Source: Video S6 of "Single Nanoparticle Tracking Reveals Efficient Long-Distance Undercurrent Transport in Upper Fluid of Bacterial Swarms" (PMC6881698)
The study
The authors spray gold nanorods (40 × 84 nm, PEG-coated to be electrically neutral) as an aerosol onto swarming Bacillus subtilis 3610 (wild type) on wet agar, and track single rods to study the thin layer of fluid the bacteria swim in.

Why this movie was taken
It sets the motion of a nanorod beside the motion of the bacteria around it. Imaging is by inverted darkfield microscopy (20X objective, colour camera) near the edge of the bacterial monolayer. Single panel: the raw image with particle image velocity (PIV) vectors, computed from the moving bacteria, drawn on top. Green arrows are the PIV velocity vectors; orange arrows are interpolations. A single bacterium appears as a long brown rod. The yellow circle marks the position of one nanorod. Scale bar 10 µm. No clock is printed; the tracking analysis in the paper uses a step of 0.016 s, but the frame interval of this file is not stated.

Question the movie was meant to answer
How, if at all, does the nanorod's motion relate to the local pattern of velocity vectors around it?

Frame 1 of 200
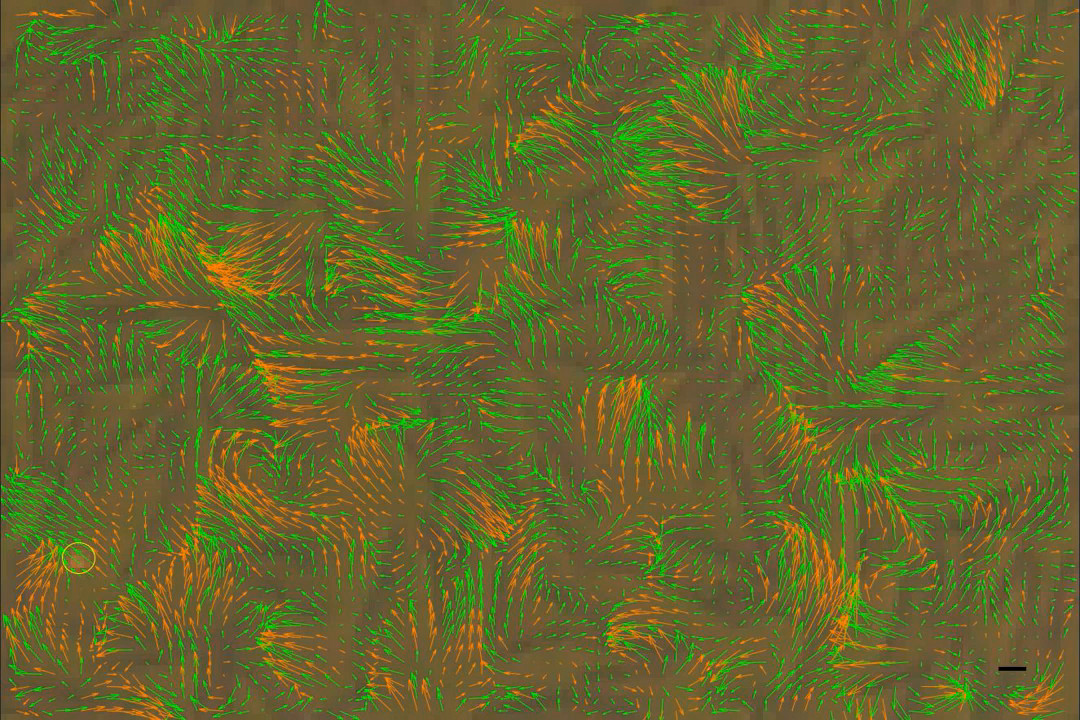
Swarming *Bacillus subtilis* cells swim as a crowded monolayer in a thin film of fluid on agar. Each rod-shaped cell pushes itself with rotating flagellar bundles, and from other work, secreted surfactin helps the film spread. Inertia is negligible at this scale, so cells move only while their flagella drive them, and steric contact plus the flow they generate aligns neighbours into short-lived rafts and whirls. That flow may mix nutrients and signals through the colony. The neutral, PEG-coated gold nanorod cannot propel itself, and its coating should limit sticking, so it can report the fluid's motion. The experiment asks whether it follows the nearby cells, or whether fluid and cells move differently.

The swarm is already active and locally ordered, with no common direction across the field. Tens-of-micrometres patches of long, parallel vectors, several cell lengths wide, adjoin slow regions; in the close-up, a leftward stream runs above a clockwise whirl. Some vectors converge sharply, which in a monolayer may mean turning or out-of-plane motion, or partly PIV error and interpolation. The marked nanorod lies beside a fast patch, where vectors change strength and direction over a short distance. One frame cannot show its motion, so coupling remains untested.

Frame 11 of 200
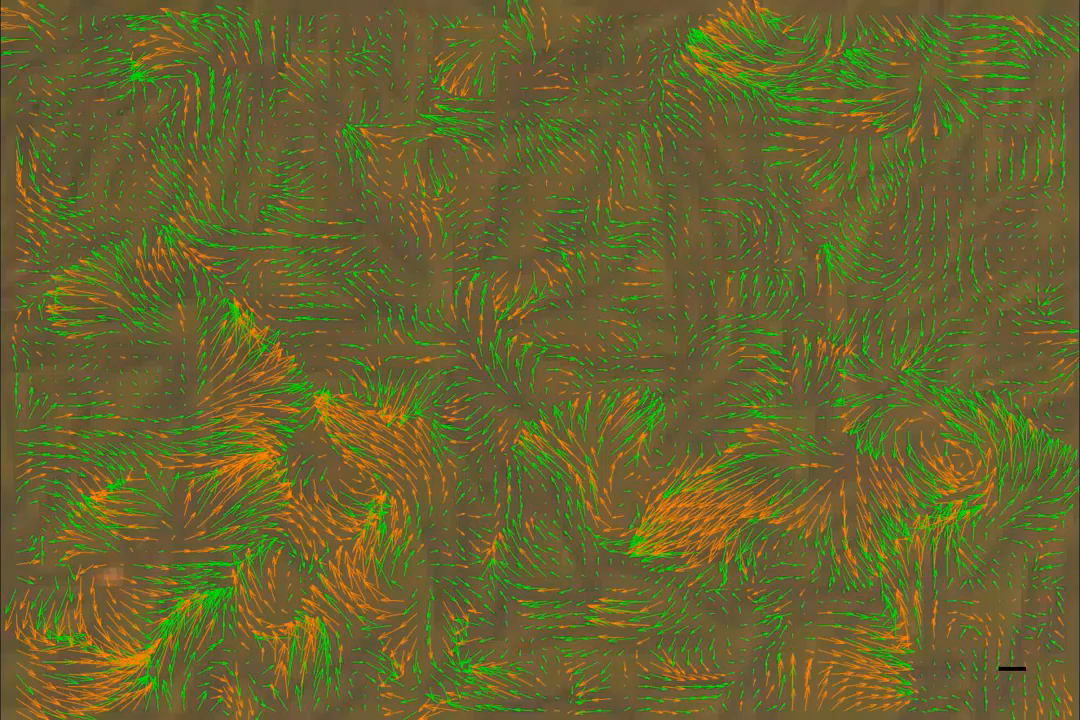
The nanorod reverses its drift, and the cells beside it reverse with it. It first moves about 7 µm one way while the nearest vectors point that way too, then turns back and covers roughly 20 µm, ending about 14 µm from its start as the vectors around it swing to the new direction. Averaged within about 13 µm, they lie within a right angle of its heading in roughly nine frames of ten. With inertia negligible, a passive rod cannot coast, so this is what fluid dragged along by neighbouring cells should do. Contact with a passing cell could also displace it, and the rod's own image may feed into the nearest PIV vectors.

Elsewhere the cells keep exchanging partners. The clockwise whirl tens of micrometres from the rod has gone, the leftward stream above it held for several frames before breaking up, and a new whirl formed briefly at the far side of the monolayer. Probably rafts collide, realign and split while each cell's flagella keep driving it.

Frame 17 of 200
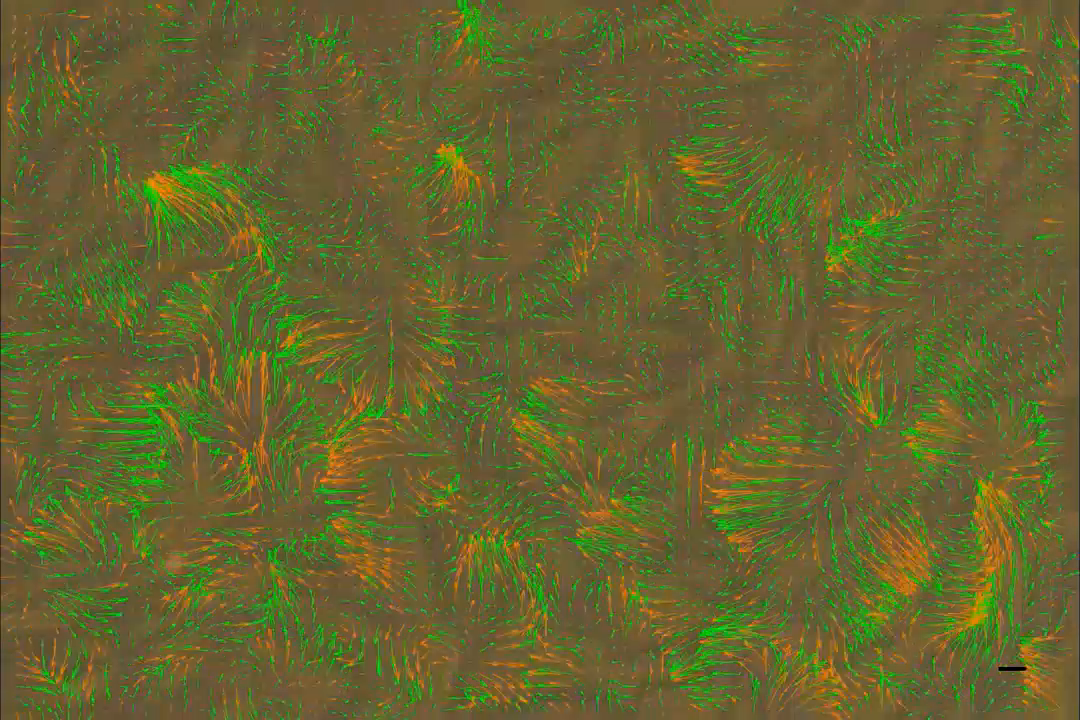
The nanorod drifts persistently with the flow at its own position, while the wider pattern of cell motion keeps reorganising. It covers about 23 µm almost straight, at close to 4 µm per frame, without reversing. A strong fan of vectors opens around it and then gives way to weaker, mixed motion, but the part of the fan that covers the rod points along its path. Averaged within about 13 µm, the vectors lie within a right angle of its heading in every frame.

So the rod need not follow the most conspicuous neighbouring stream, yet it does move with the cells closest to it. Probably the flagella of those cells drive the fluid that carries it. Riding with one cell or raft could look the same. The fans may partly be PIV error, since real cells cannot keep spreading out from one point in a monolayer, and one track cannot separate these explanations.

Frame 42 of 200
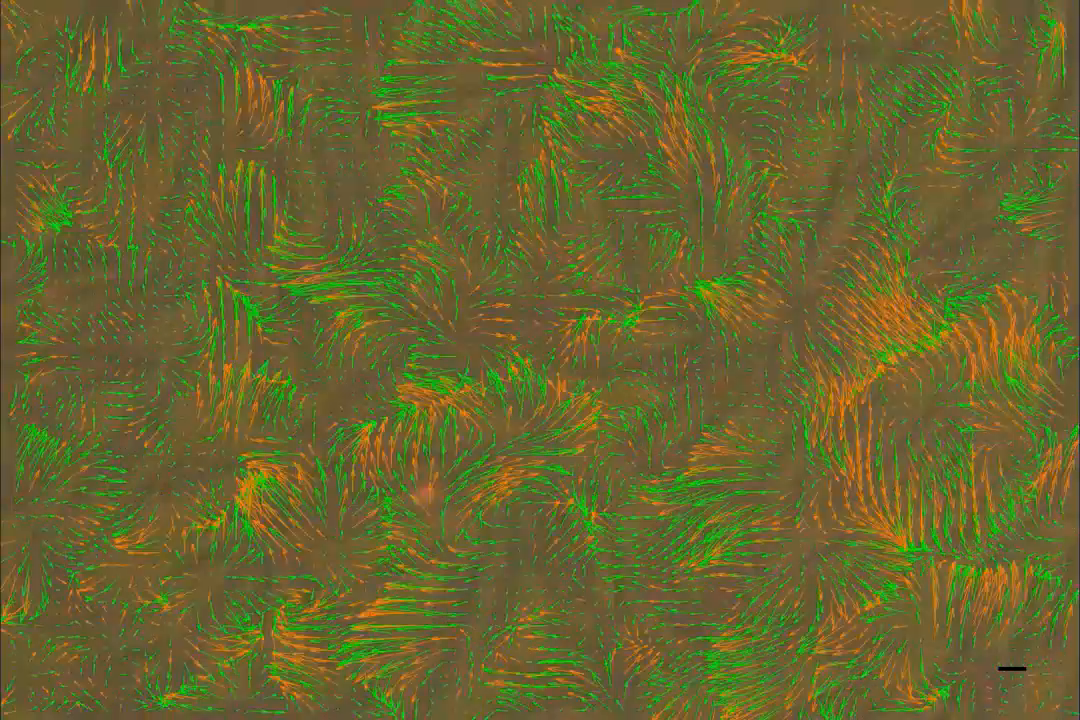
The cells beside the nanorod carry it, or move with it, over a long and nearly straight run. The rod travels roughly 95 µm at a fairly steady 3 to 4 µm per frame, crossing the field without circling or reversing. Streams beside it form, arch and break up within a few frames, but whichever cells are nearest keep driving roughly the same way: averaged within about 13 µm, their vectors lie within a right angle of its heading in every frame, and they stay long while the rod stays fast.

Local cell velocity therefore predicts the rod's general direction here, although single vectors do not give its exact path. Probably successive rafts hand the fluid on in one direction, so the rod keeps going while each raft breaks up. A slower film-wide flow, driven by surfactant or osmosis, could add a shared drift, and attachment to one persistent swimmer is not excluded. Such a run could carry secreted molecules farther than one raft lasts.

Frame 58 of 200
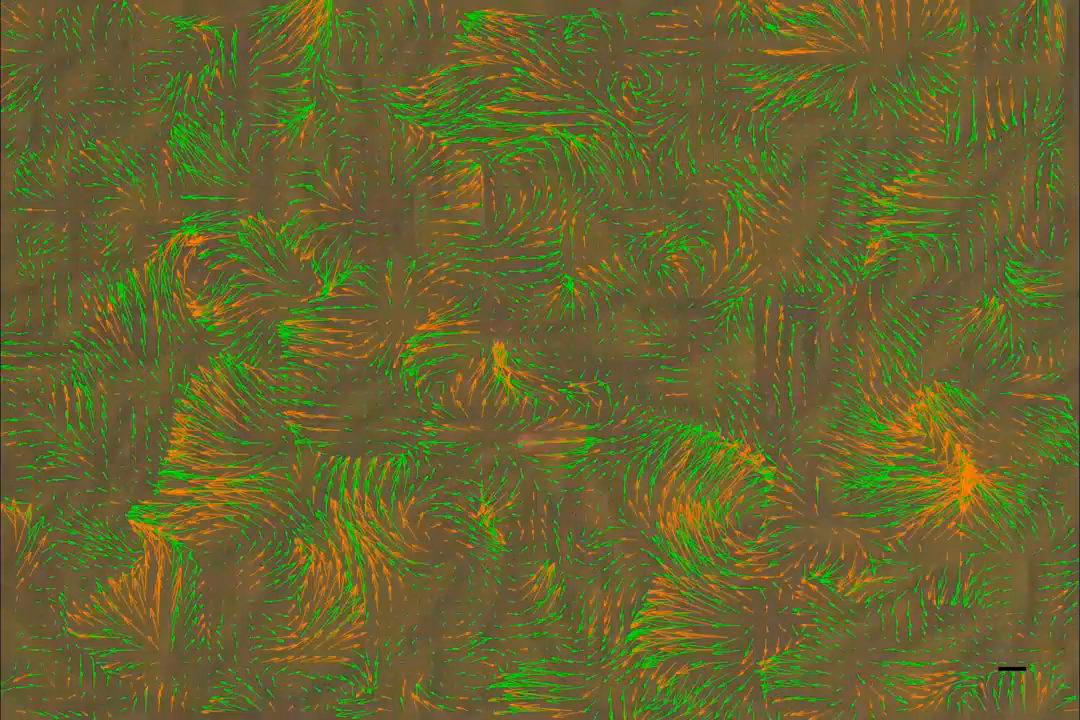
The current carrying the nanorod slows and partly recovers, in step with the cells beside it. The rod covers roughly 40 µm without reversal, first at almost 4 µm per frame, then at about half that, before recovering to around 3. The vectors within about 13 µm shorten as it slows. They always point within a right angle of its heading, but in the first half they run 30 to 55 degrees off it, and the path itself bends only gently. Meanwhile an arched stream near the rod disperses, and another forms over it and is gone within a few frames.

Nearby flagellar drive therefore probably sets most of the push, though the rod does not copy the vectors exactly; a broader current or a change in the rod's depth could account for the offset. Far from the rod, a broad stream reorganises into a curved stream and a sharp focus of vectors. Cells might turn or leave the plane at that focus, but with so many interpolated vectors it could be PIV error.

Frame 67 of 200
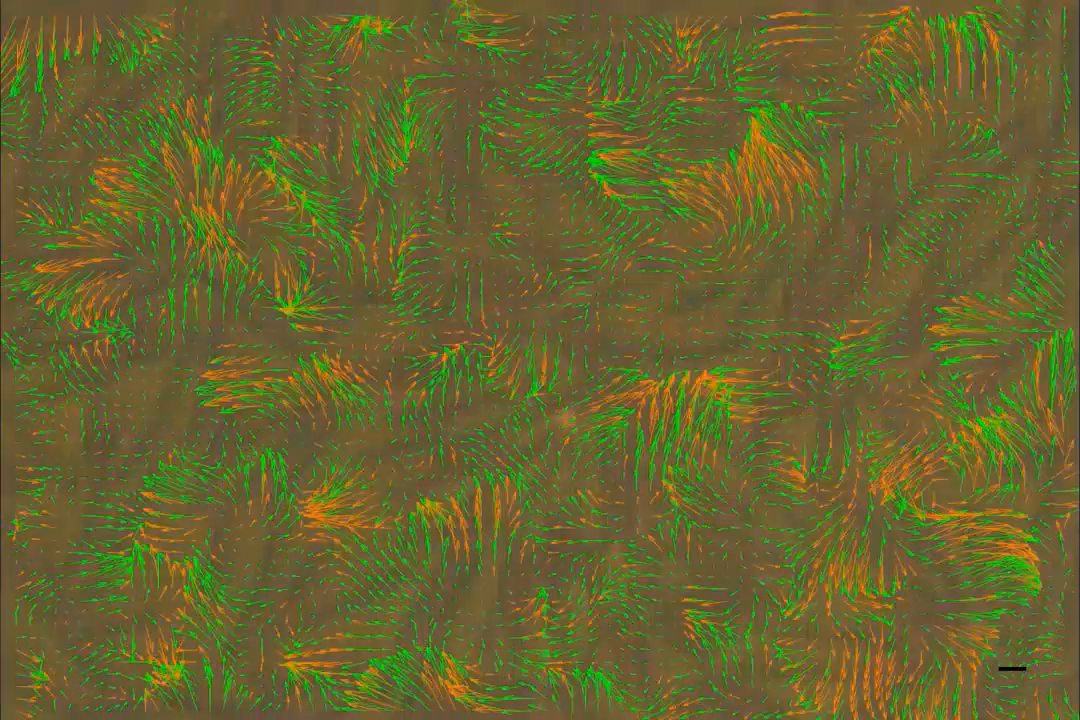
The current carrying the nanorod weakens but does not change course much. The rod advances about 3 µm per frame at first and slows to roughly 1 to 2 µm per frame, covering only about 17 µm. Its path bends gently, by about 20 degrees, without stopping for long or reversing.

The nearest cells change in the same way. At first their vectors converge just ahead of the rod along its path; later upright vectors cross its position, and it shifts a few micrometres along them. Within about 13 µm the vectors are shorter than during its long run and lie close to its heading throughout. Without inertia, slowing means a weaker push, so probably the flagella around the rod are driving the fluid less strongly, or less coherently. A change in its depth remains possible.

Elsewhere in the monolayer, a broad stream fans out, arches and disperses within a few frames, as rafts probably realign.

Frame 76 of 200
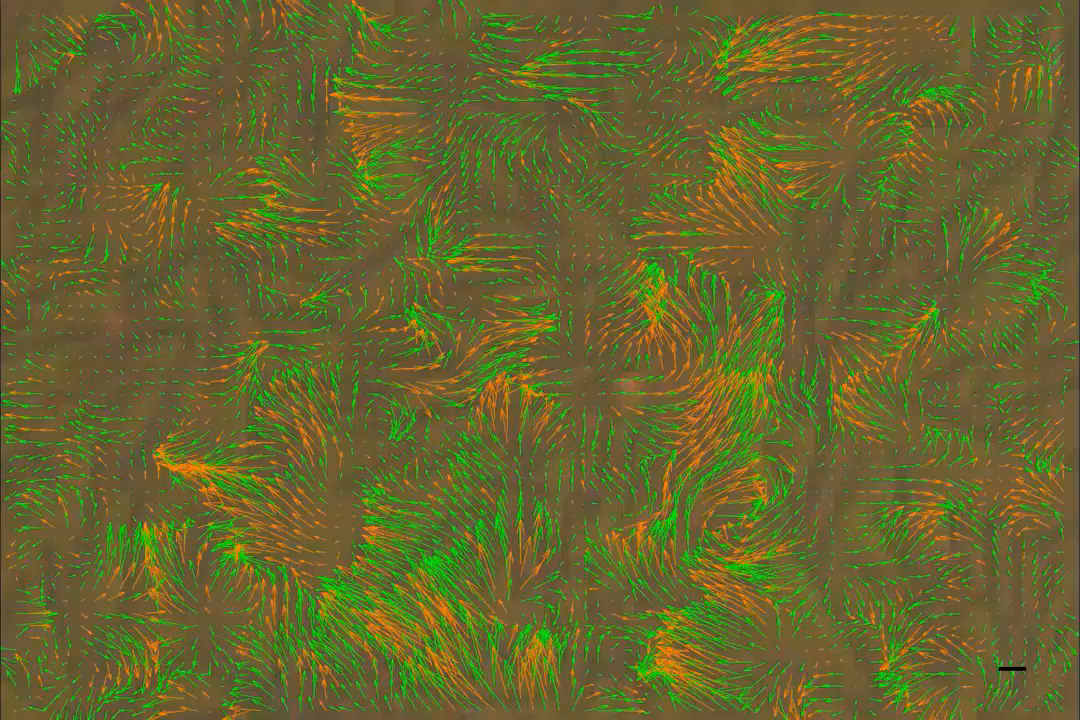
The fluid speeds the nanorod up again on essentially the heading it had before the slowdown, so the earlier bend was small and temporary. The rod covers about 26 µm almost straight, rising from about 2 to 4 µm per frame, then slowing in the last steps.

The cells beside it agree closely. Strong motion stays just ahead of the rod for several frames, although its pattern shifts, and around mid-interval a fast oblique band reaches the rod during its quicker phase. Averaged within about 13 µm, the vectors lie within about 20 degrees of the rod's heading on average, and they lengthen as it accelerates. By the end it sits among weaker vectors with a strong curved stream next to it. Nearby flagellar drive therefore probably supplies both the direction and much of the speed of this push, while neighbouring streams that do not overlie the rod have less effect. The final slowing could also mark a change in its depth.

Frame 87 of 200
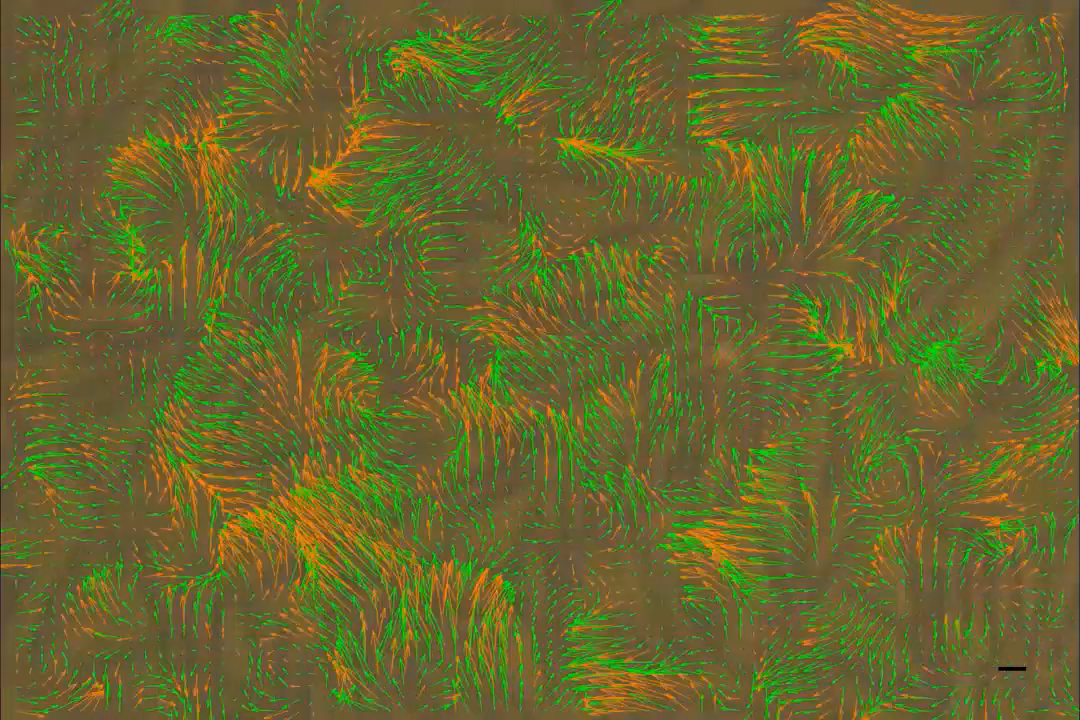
The fluid again carries the nanorod at speed, so the slowing that ended the last interval was only a brief lull. The rod moves about 36 µm on nearly the same heading, at 4 to 5 µm per frame early on and mostly 2 to 3 afterward, bending slightly near the end. A strong cell stream covers the rod and lies just ahead during the fast phase, pointing along its path, and the nearby vectors shorten as it slows. Another strong band soon forms nearby without restoring the speed. The nearest vectors stay within a right angle of the heading throughout, though later they run about 30 to 40 degrees off it. Nearby flagellar drive therefore probably gives most of the push, while a broader current or a different depth may explain the offset.

Far from the rod, one broad stream stays active throughout, though its orientation swings, so not every patch vanishes within a few frames. Such longer-lived patches could help sustain slower currents, but nothing here shows that they drive this rod.

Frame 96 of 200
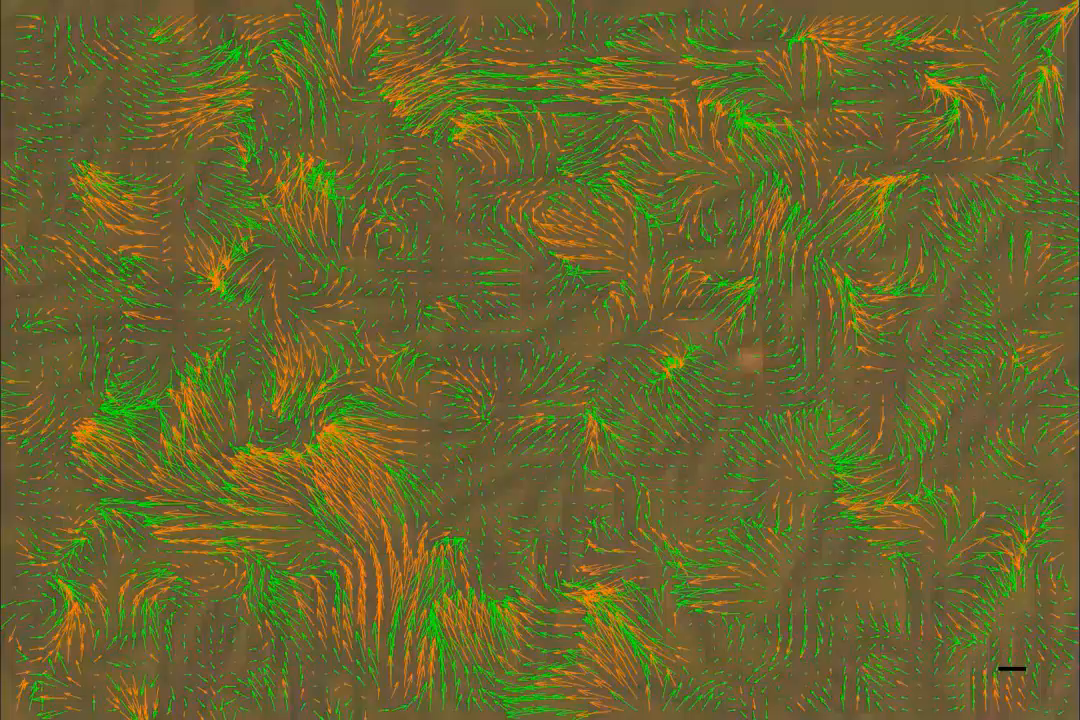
The current carrying the nanorod weakens and swings round, as the cells beside it do. The rod follows only about 14 µm of path, at roughly 2 µm per frame at first and about 1 µm later, and curves clockwise through more than a quarter-turn.

The nearest vectors become the shortest so far, about half their length during the long straight run. As the rod curves, a weak clockwise pattern appears beside it for a few frames: vectors run forward past the rod and then bend down its far side, matching the way it turns. Afterward the directions become mixed and agree less well with its motion. Probably the rod has drifted to the edge of a small, slow whirl, where the push from nearby flagella is weak and turns easily. Brownian motion matters more for so small a particle in weak flow, but the gradual curve suggests changing flow.

Far away, a stream about 100 µm across stays active throughout, although its cells fan and bend repeatedly. Nothing here links it to the rod's turn.

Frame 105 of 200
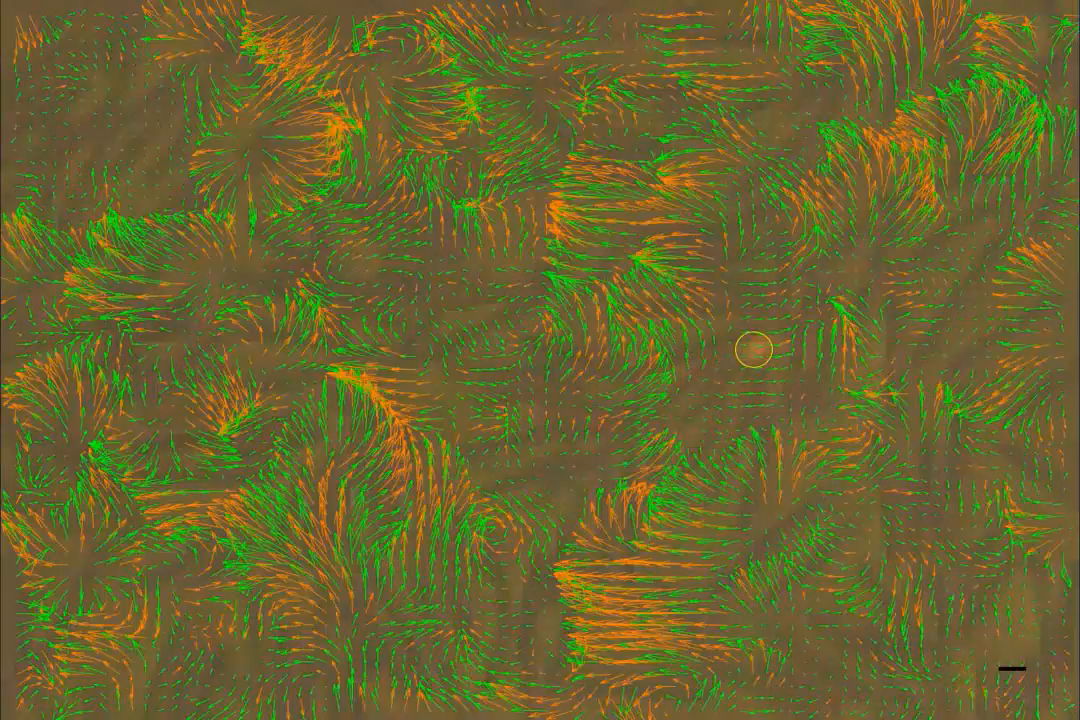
The nanorod is almost stopped because it sits in a quiet pocket of the swarm. It ends only about 4 µm from where it began, after nine frames in which it once covered 30 µm or more, creeping by a micrometre or two with a hint of drift one way and then back, which Brownian motion alone could produce.

The cells elsewhere have not stopped, and strong patches form some 15 µm away and more. At the rod's own spot, however, the vectors are only about half as long as during its fast run, and their direction swings from frame to frame. So the stall does not contradict coupling to nearby cells: weak, alternating pushes should leave a passive rod nearly in place. Probably opposing flagellar flows cancel here, making a stagnation zone between active patches. Brief sticking to a cell or the agar would look the same, though the PEG coat makes it less likely, and renewed drift would argue against lasting attachment.

Far away, the broad stream persists, fanning repeatedly, then thins into an arch.

